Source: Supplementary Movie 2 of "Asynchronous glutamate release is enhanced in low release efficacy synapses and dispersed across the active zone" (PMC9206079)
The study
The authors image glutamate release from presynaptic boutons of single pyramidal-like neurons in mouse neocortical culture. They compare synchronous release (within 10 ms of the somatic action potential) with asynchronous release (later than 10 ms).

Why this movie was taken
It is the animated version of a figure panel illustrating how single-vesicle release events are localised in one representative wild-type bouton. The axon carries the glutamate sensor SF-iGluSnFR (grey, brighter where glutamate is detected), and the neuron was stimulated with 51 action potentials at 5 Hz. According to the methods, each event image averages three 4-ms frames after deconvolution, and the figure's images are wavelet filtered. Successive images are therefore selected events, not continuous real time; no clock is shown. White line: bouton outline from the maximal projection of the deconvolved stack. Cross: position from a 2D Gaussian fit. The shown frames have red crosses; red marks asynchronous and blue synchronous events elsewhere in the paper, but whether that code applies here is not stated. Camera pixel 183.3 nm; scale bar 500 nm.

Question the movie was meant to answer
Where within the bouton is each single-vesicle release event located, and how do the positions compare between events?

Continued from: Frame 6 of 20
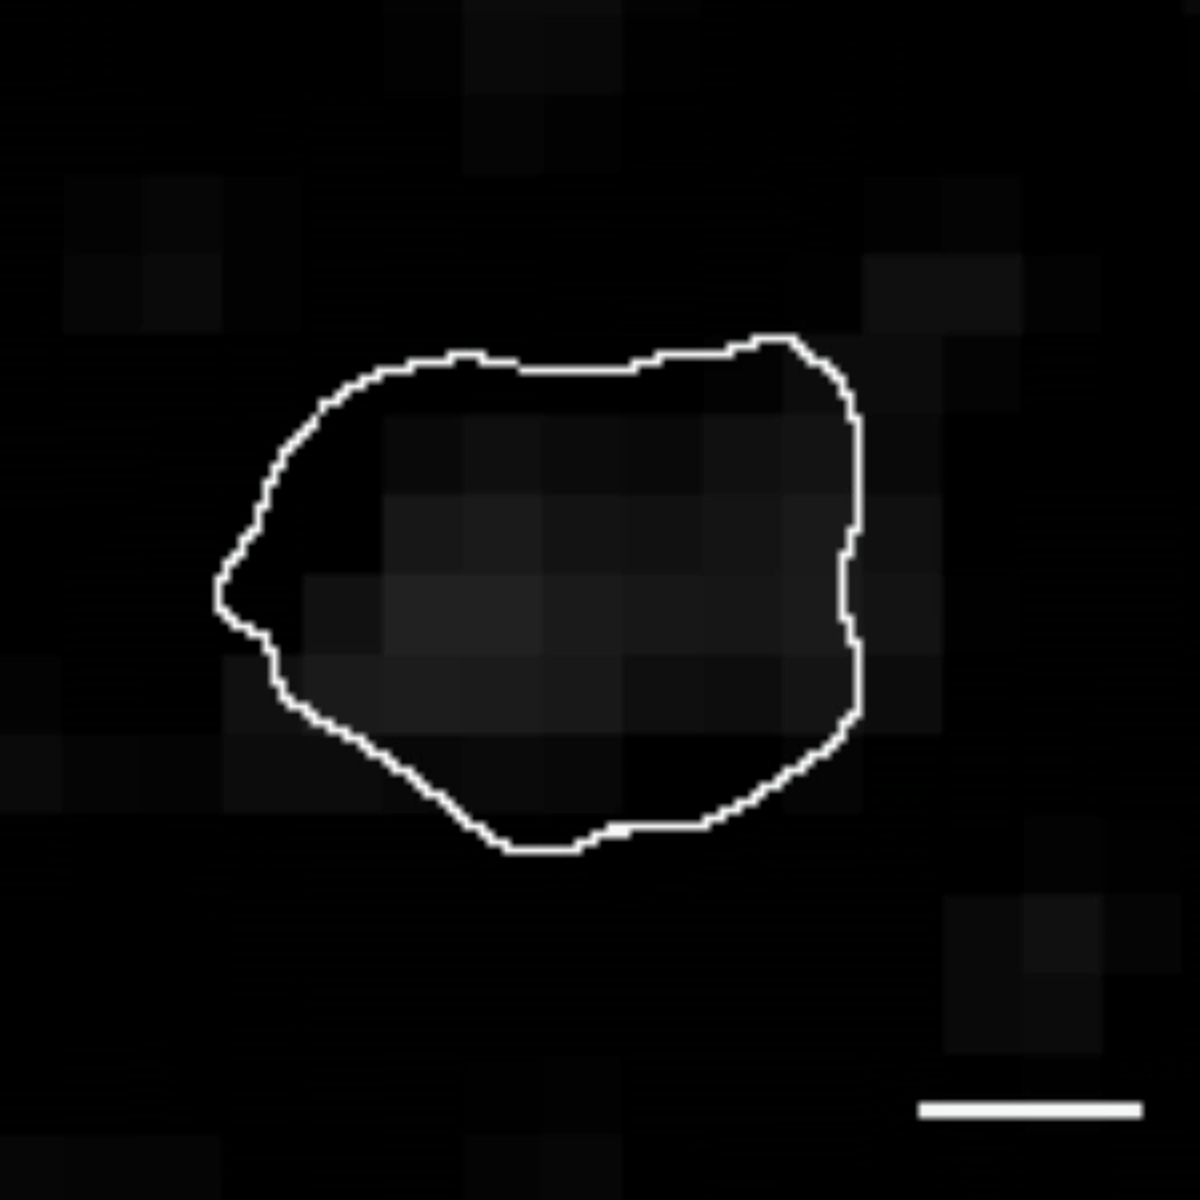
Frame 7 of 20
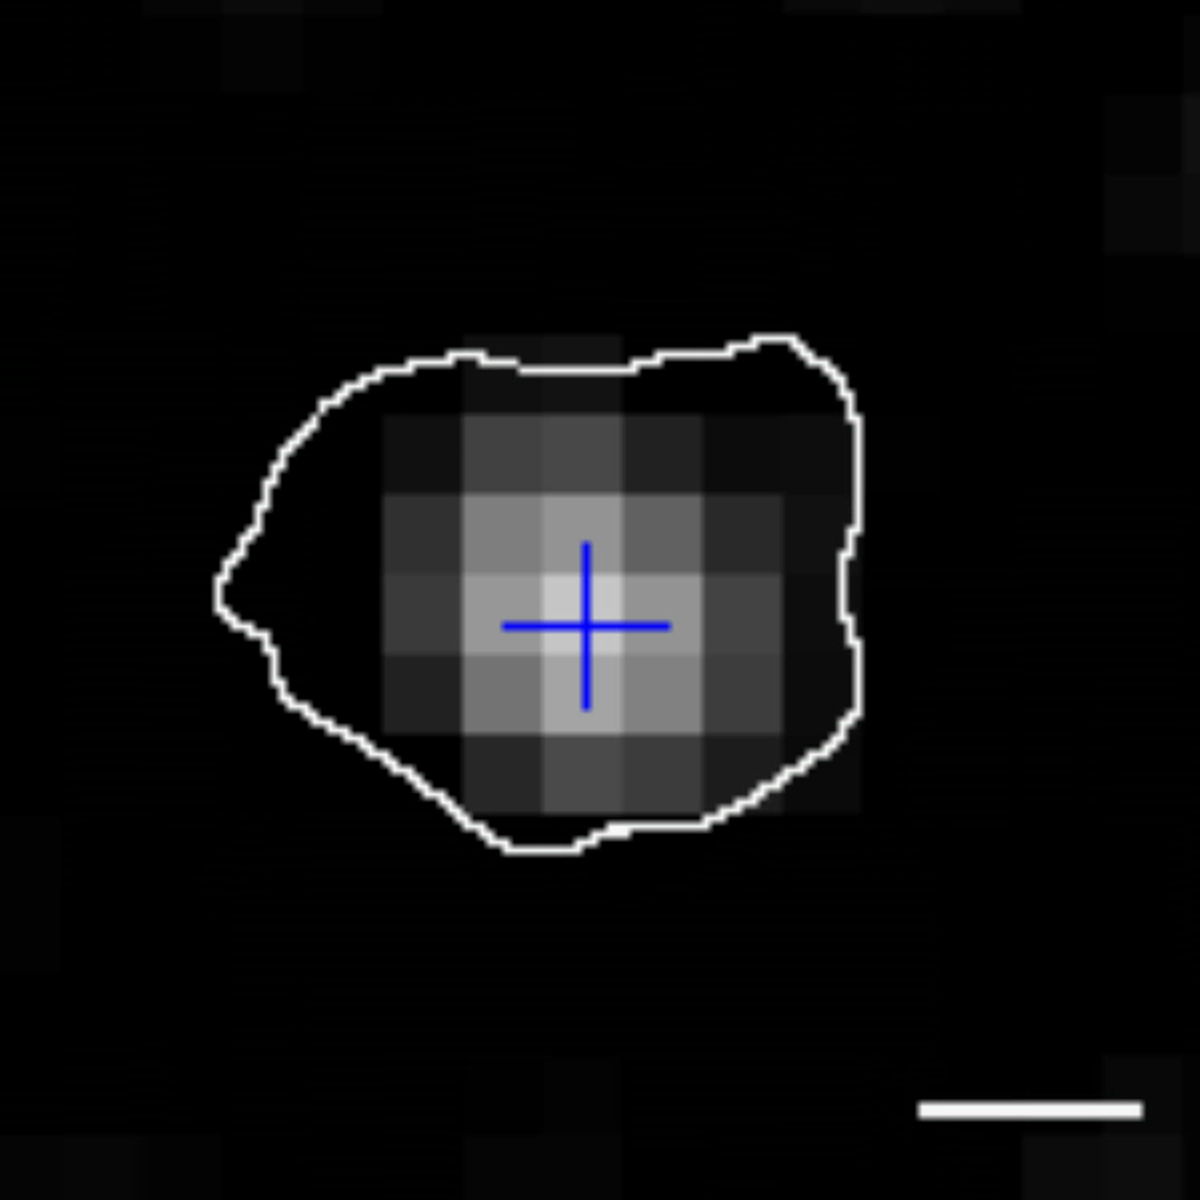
The bouton releases glutamate again, probably synchronously by the cross code, so the weak response in frame 6 was not a lasting loss of release. At least one vesicle must have been docked and primed, though without a clock the movie cannot show how quickly a site refilled. SF-iGluSnFR rises about sixfold at its peak, slightly above the level of frame 5, from a single compact patch near the bouton's middle, while the edge favoured by several earlier events is only weakly lit.

The fit lies within about 30 nm of the brightest pixel's centre, and the patch is nearly symmetrical, as expected for one fusion site blurred by optics and glutamate diffusion. This strong, well-fitted event supports a real central site rather than noise pulling the fit. Three of the four probable synchronous events now lie toward the middle and both probable asynchronous ones nearer the edge, but six events are too few to call that a spatial separation.

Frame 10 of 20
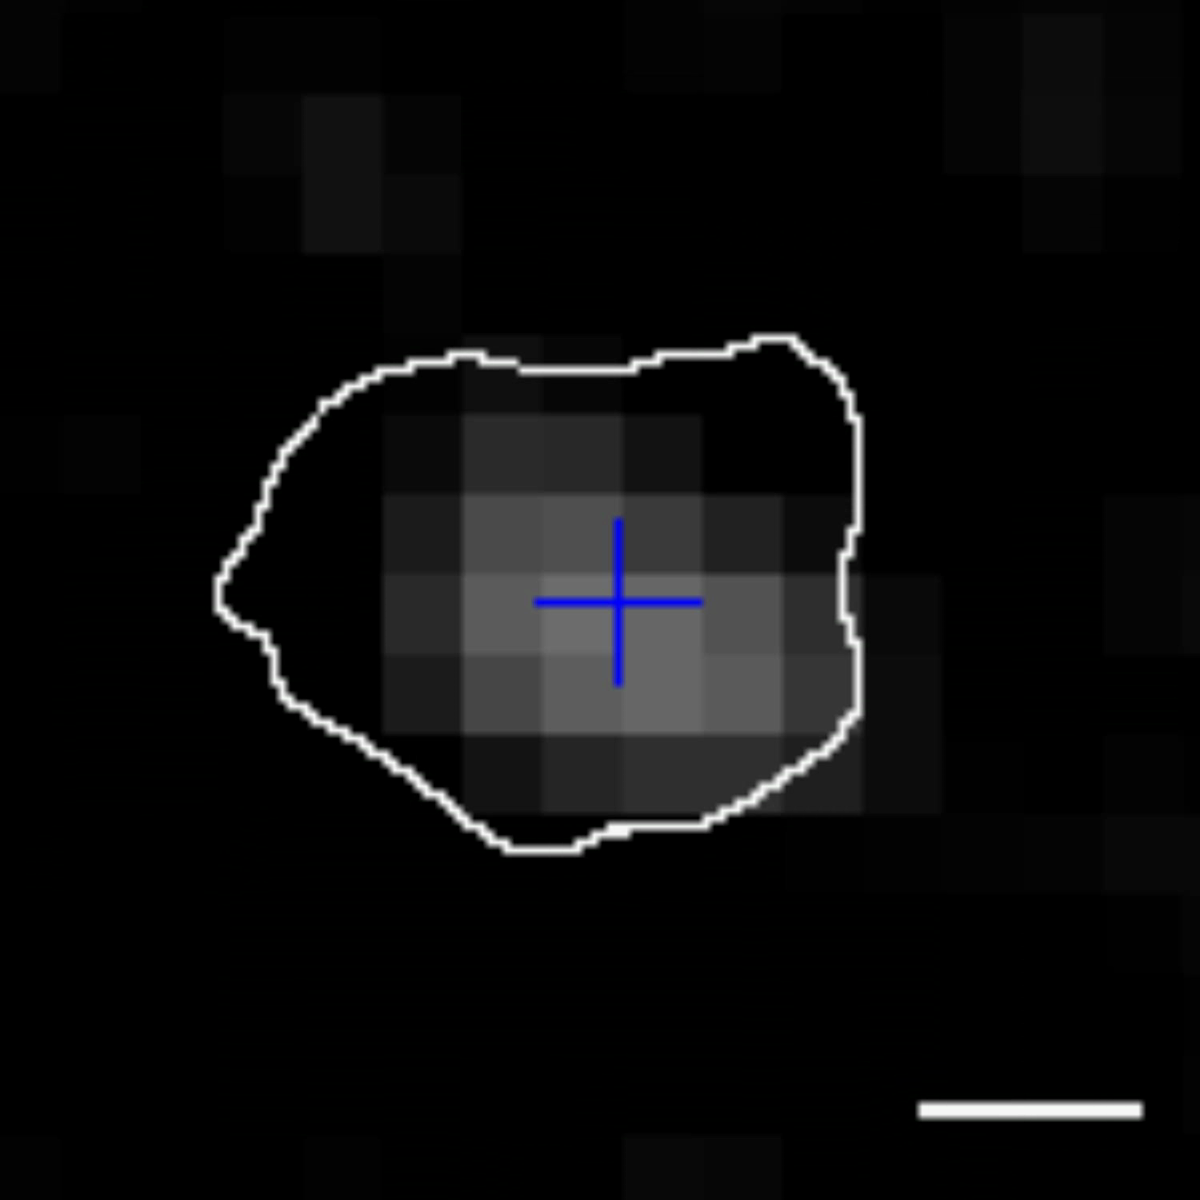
The bouton releases glutamate three more times from its middle region, first probably synchronously, then asynchronously, then synchronously again by the cross code. From frame 7 onward each fitted position lies within about 160 nm of the one before, and the two furthest apart, frames 8 and 10, are separated by about 185 nm, one camera pixel. Vesicles fusing at neighbouring docking sites in one active zone would scatter this way, and so would localisation error. The asynchronous event in frame 9 lies only about 75 nm from the strong synchronous event in frame 7, so my earlier hint that synchronous release is central and asynchronous release nearer the edge now looks weaker.

SF-iGluSnFR peaks at about two-thirds of frame 7's level in frame 8, recovers somewhat in frame 9, then falls to about half. This rise and fall fits variable vesicle content or fusion timing better than steady depletion. The frame 8 fit lies roughly 200 nm from its brightest pixel, and the frame 10 response is broad and flat, so these positions should be read loosely, although both fits stay within about 80 nm of the centres of their patches.

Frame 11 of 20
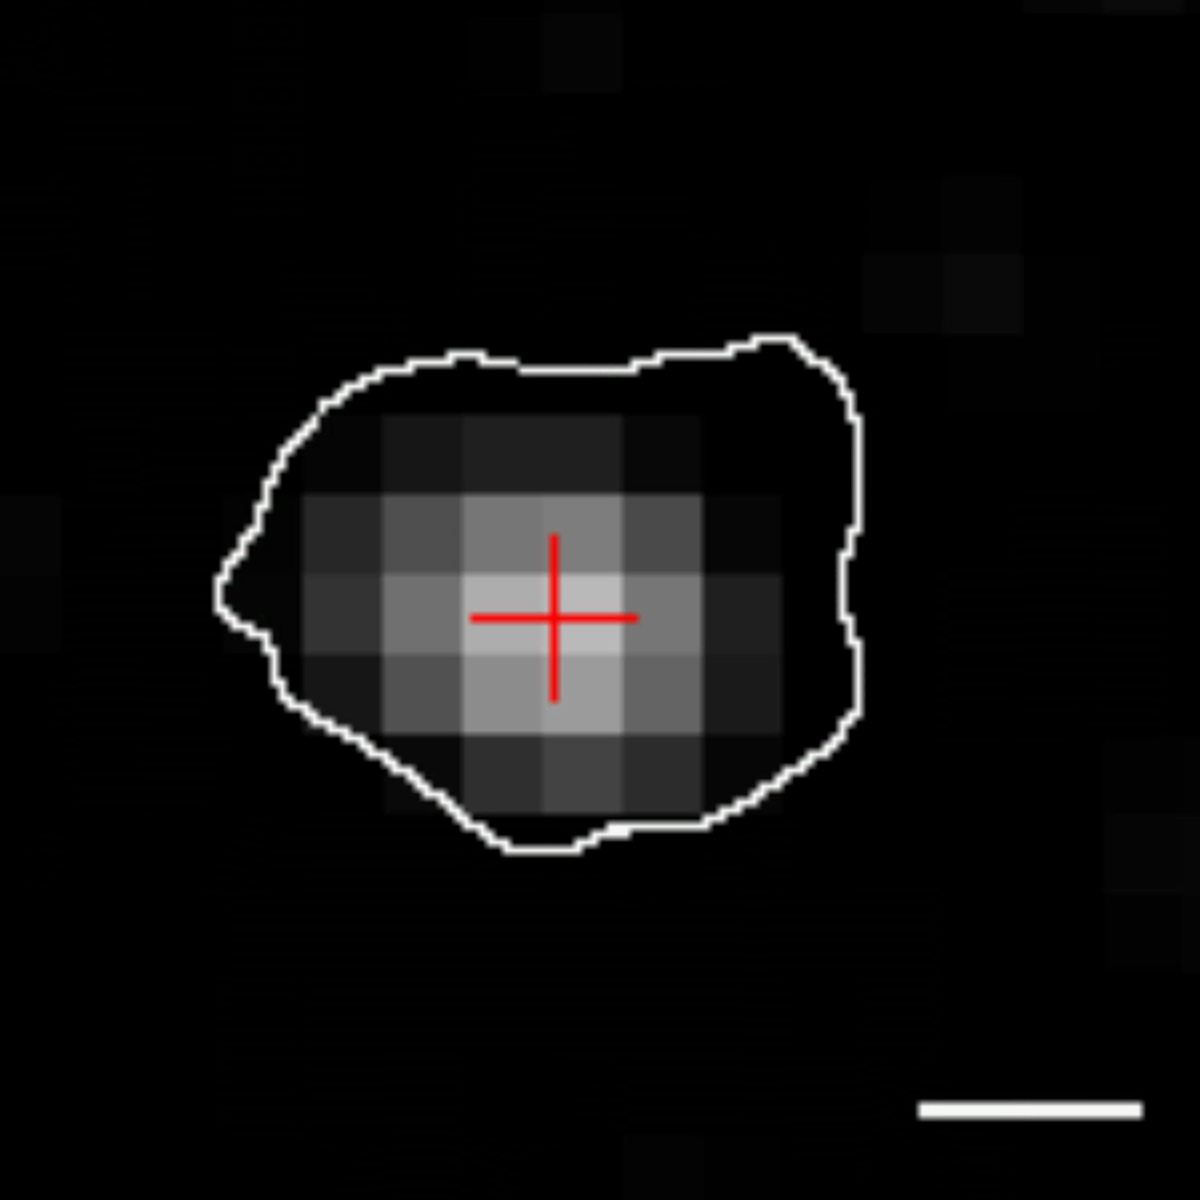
The bouton releases glutamate again, now probably asynchronously by the cross code, from close to the centre of its outline. The fitted position moves about 145 nm from frame 10, still under one camera pixel, so neighbouring docking sites or uncertainty in the earlier broad event could both explain the shift. This position is better supported, because the fit falls between the two brightest pixels of a compact, nearly symmetrical SF-iGluSnFR patch. Together with frame 9, it further weakens the idea that asynchronous release is confined to the bouton's edge.

The sensor's peak rises by about 70%, but its summed signal by only about a quarter, so this vesicle probably did not hold much more glutamate. In frame 10 the transmitter may have spread further before or during the averaged frames, or noise may have flattened the response. A vesicle fusing late can evidently give as sharp a signal as a synchronous one.

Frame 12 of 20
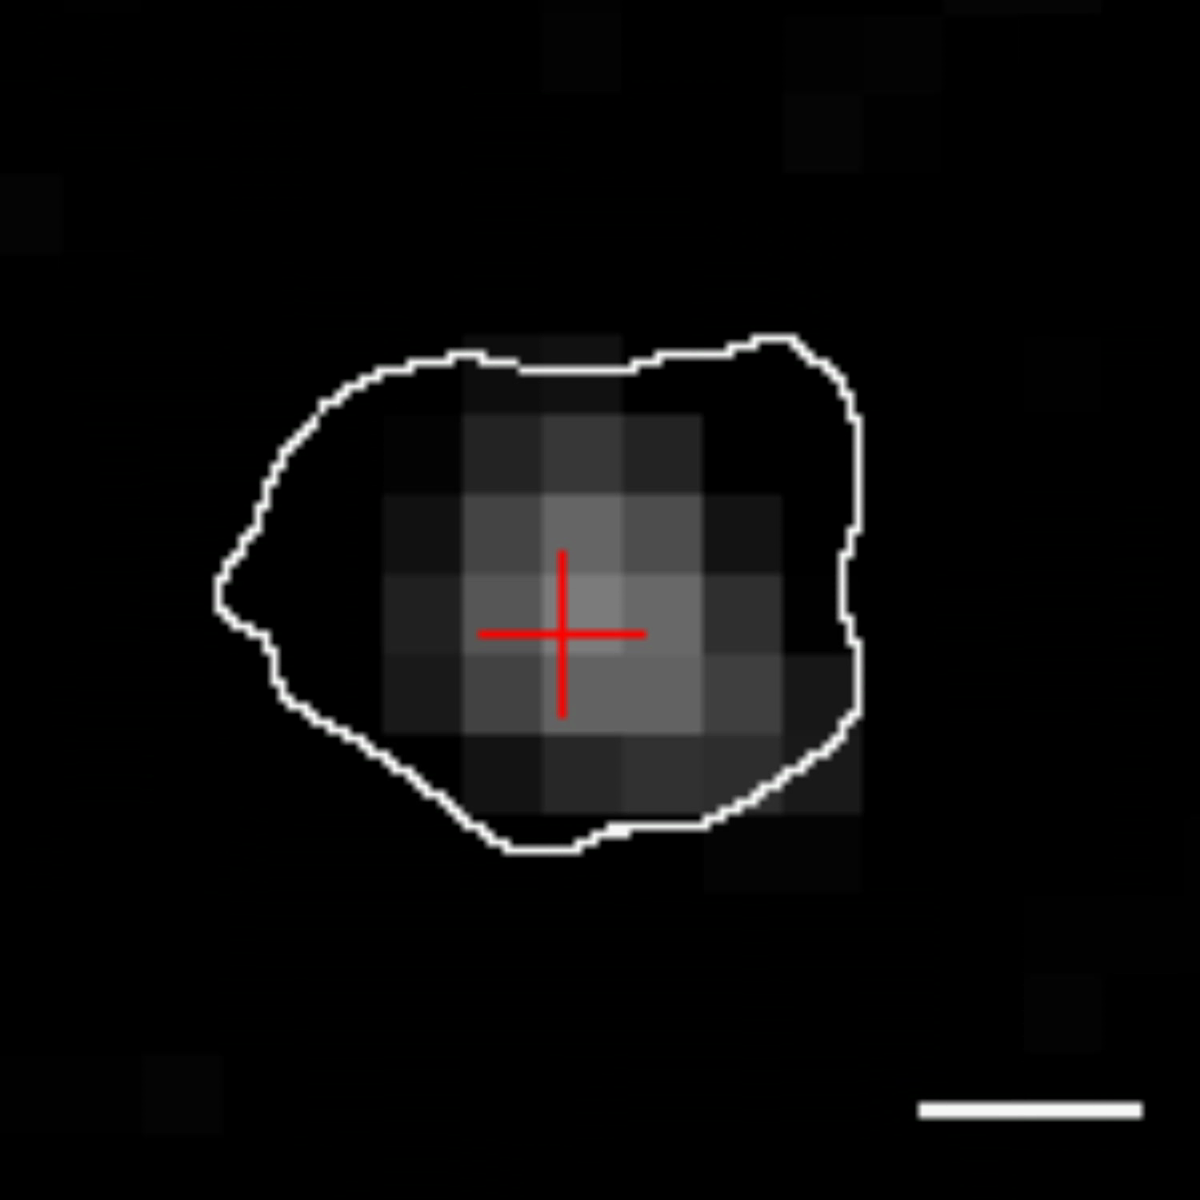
The bouton releases glutamate again, probably asynchronously for a second image in a row, and once more from its middle. The fitted position moves only about 40 nm, roughly one vesicle diameter. Taken alone, this suggests reuse of the same or an adjacent docking site, and two central asynchronous events further weaken any restriction of that mode to the edge. With no clock, the movie cannot show whether the site had time to refill.

The SF-iGluSnFR patch as a whole shifts further than its fit: its intensity-weighted centre moves about 140 nm, signal fades on one flank, and a faint skirt reaches the opposite edge. Exact reuse is therefore less secure than the fit implies, although both measures stay below one camera pixel. The sensor's peak falls by about a third and its summed signal by roughly a quarter, so less glutamate was probably detected, through vesicle content, fusion timing or noise.

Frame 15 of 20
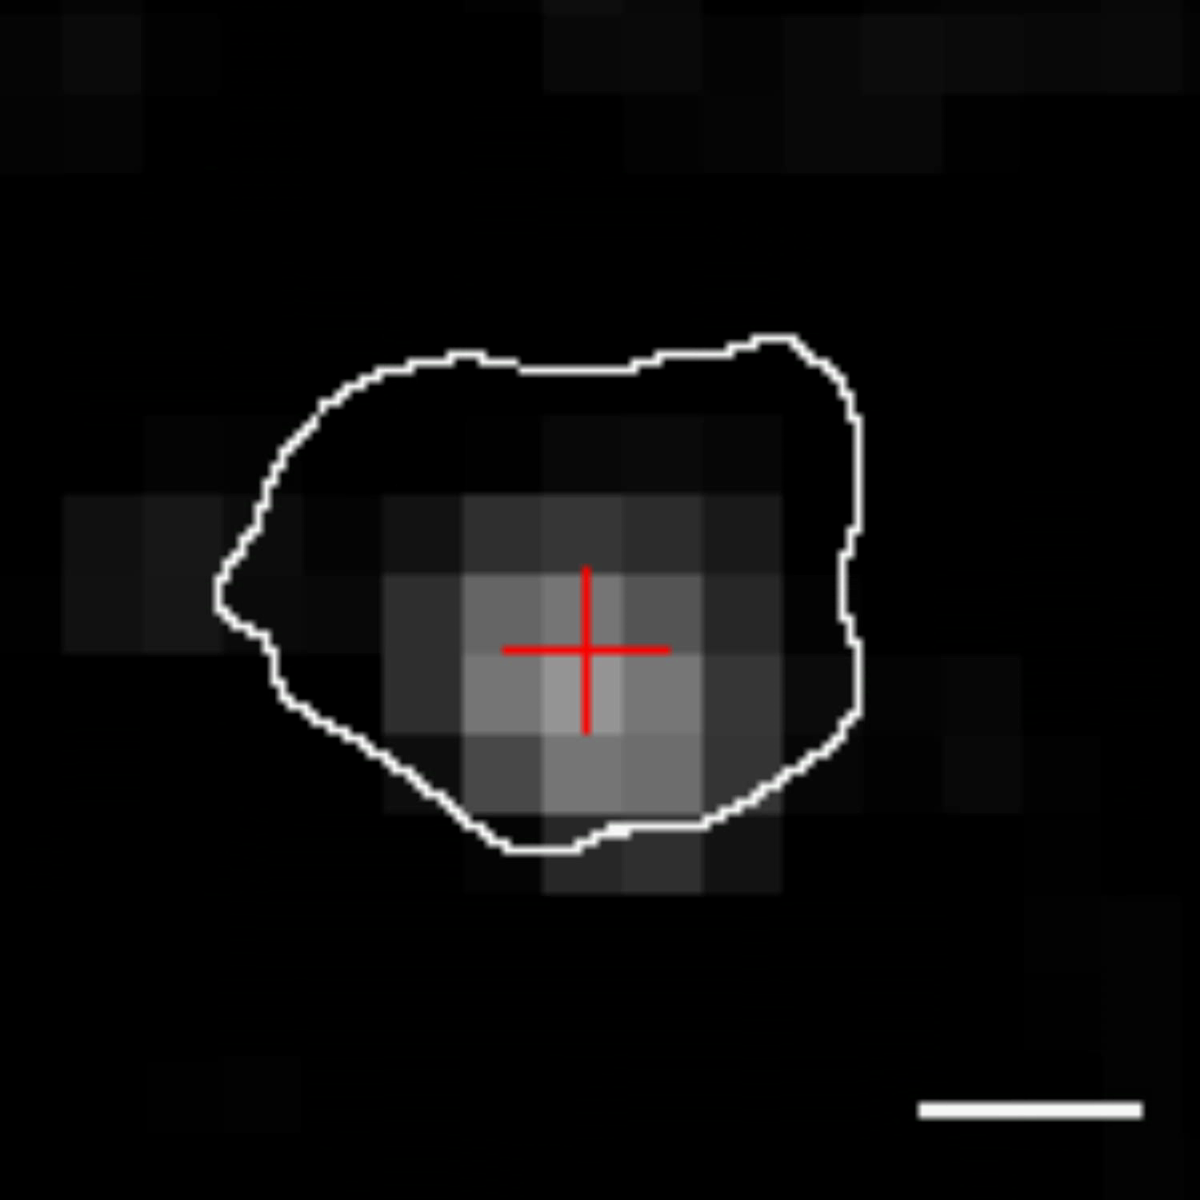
The bouton releases three more times, probably twice synchronously from its middle region and then once asynchronously from nearer an edge by the cross code. The first synchronous fit lies only about 90 nm from the asynchronous one in frame 12, closer than the two synchronous fits are to each other (about 120 nm), so both modes probably draw on overlapping parts of one active zone.

The last event lies about 190 nm, roughly one camera pixel, from the second synchronous one. Here the SF-iGluSnFR patch moves toward the bouton's edge along with its fit and spills slightly past the outline, so a different docking site is more plausible than a fitting error, though not proven. It need not be a newly used place: the fit comes within about 25 nm of frame 9's, though the patches are centred about 115 nm apart.

The sensor's peak rises by about half in the synchronous events, then falls by about a fifth. The bouton therefore shows no progressive weakening of its successful events. The first synchronous patch is somewhat elongated, but no more than several earlier ones, and its fit lies within about 30 nm of the patch's centre, so its position is among the better supported.

